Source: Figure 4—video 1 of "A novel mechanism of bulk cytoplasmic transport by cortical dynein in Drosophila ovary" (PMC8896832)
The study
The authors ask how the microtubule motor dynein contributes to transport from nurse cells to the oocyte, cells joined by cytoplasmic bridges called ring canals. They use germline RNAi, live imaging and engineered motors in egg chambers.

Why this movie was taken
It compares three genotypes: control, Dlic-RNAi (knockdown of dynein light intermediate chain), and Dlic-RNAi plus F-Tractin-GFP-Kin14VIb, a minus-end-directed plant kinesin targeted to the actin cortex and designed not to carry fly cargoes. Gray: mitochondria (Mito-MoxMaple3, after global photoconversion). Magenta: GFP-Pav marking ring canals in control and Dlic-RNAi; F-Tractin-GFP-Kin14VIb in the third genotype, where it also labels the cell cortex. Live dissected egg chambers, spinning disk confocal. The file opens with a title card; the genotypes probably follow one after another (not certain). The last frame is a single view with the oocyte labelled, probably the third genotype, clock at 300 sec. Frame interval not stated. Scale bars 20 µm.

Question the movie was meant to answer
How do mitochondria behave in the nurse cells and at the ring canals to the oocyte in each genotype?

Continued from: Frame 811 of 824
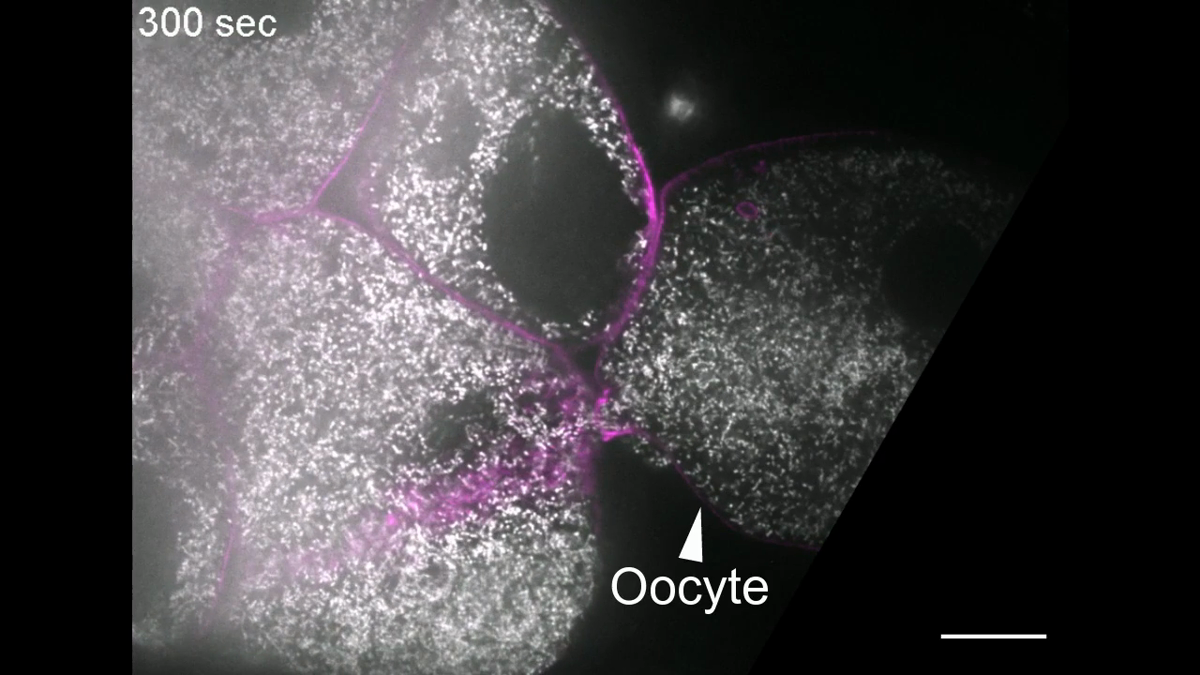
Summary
Nurse cells make mitochondria and cytoplasm for the oocyte and pass them through ring canals. Each genotype ran 0 to 300 sec, followed by a replay.

In control (frames 139–323), nurse-cell mitochondria remixed throughout. Those near the GFP-Pav-marked canal converged on it, passed into the oocyte together at about 0.2–0.3 µm/s, and slowed as they spread into a plume about 25 µm deep that did not grow.

After Dlic-RNAi (433–585), nearly every mitochondrion kept its place, within about 0.2 µm over 290 sec once chamber drift is removed. The oocyte was only about 17 by 8 µm, and a mitochondrion lay in its open canal without passing.

With F-Tractin-GFP-Kin14VIb added (649–811), nurse-cell mitochondria remixed again, more slowly than in control. Mitochondria moved through the probable canal toward the oocyte at about 0.03–0.04 µm/s and fanned out inside at up to about 0.08 µm/s. The oocyte, at least 75 µm across, was well stocked.

The simplest reading is that cortical minus-end motors slide microtubules, which drag cytoplasm and mitochondria. Sliding itself was not visible, because microtubules were unlabelled.

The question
Largely yes. Mitochondria stream from nurse cell to oocyte in control (frames 145–323), stop after Dlic-RNAi both in the nurse cells and in the canal (433–585), and move into the oocyte again with cortical kinesin-14 (651–811). The control–Dlic-RNAi contrast is clear: large-scale mitochondrial motion probably needs dynein. In another movie of the study, mitochondria near the canal in Dhc64C-RNAi are likewise still. Rescue of direction is supported, but the rate is roughly a tenth of control, inflow on the nurse-cell side was not resolved, and oocyte streaming may add to the motion inside. Shared motion of neighbours fits dragged cytoplasm but does not by itself exclude direct carriage. One chamber per genotype, differences in age, variable knockdown and focal drift also limit the conclusion.

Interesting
1. A control nurse-cell nucleus smoothed between about 75 and 175 sec and regained notches from about 200 sec, ending about as lobed as it began. Dynein-driven flow or microtubules may push on the envelope, or motors may pull on it; Dlic-depleted nuclei looked only modestly steadier. Confidence: moderate for the change, low for the cause. Test: image microtubules and envelope together, with and without disruption of the LINC complex that couples them.

2. Control mitochondria enter fast and form a plume at the canal, while in the rescued oocyte they enter about ten times more slowly and spread more evenly. Slow entry may let dispersal keep up, so no plume forms; oocyte age, focal plane or a difference in retention could also explain it. Confidence: moderate for the slower entry in this plane, low for the explanation. Test: compare stage-matched chambers in three dimensions, photoconverting only nurse-cell mitochondria to follow arrivals.

3. A motor-rich band stays in place beside the rescued canal, while a motor-labelled ring about 4 µm across inside the oocyte sharpens and shifts by a few micrometres with the cytoplasm. The band may be an obliquely cut boundary or ectopic actin; the ring may be an actin-coated vesicle or a detached ring of actin. Confidence: low. Test: z-stacks with membrane and actin markers, plus motor-free F-Tractin as a control.

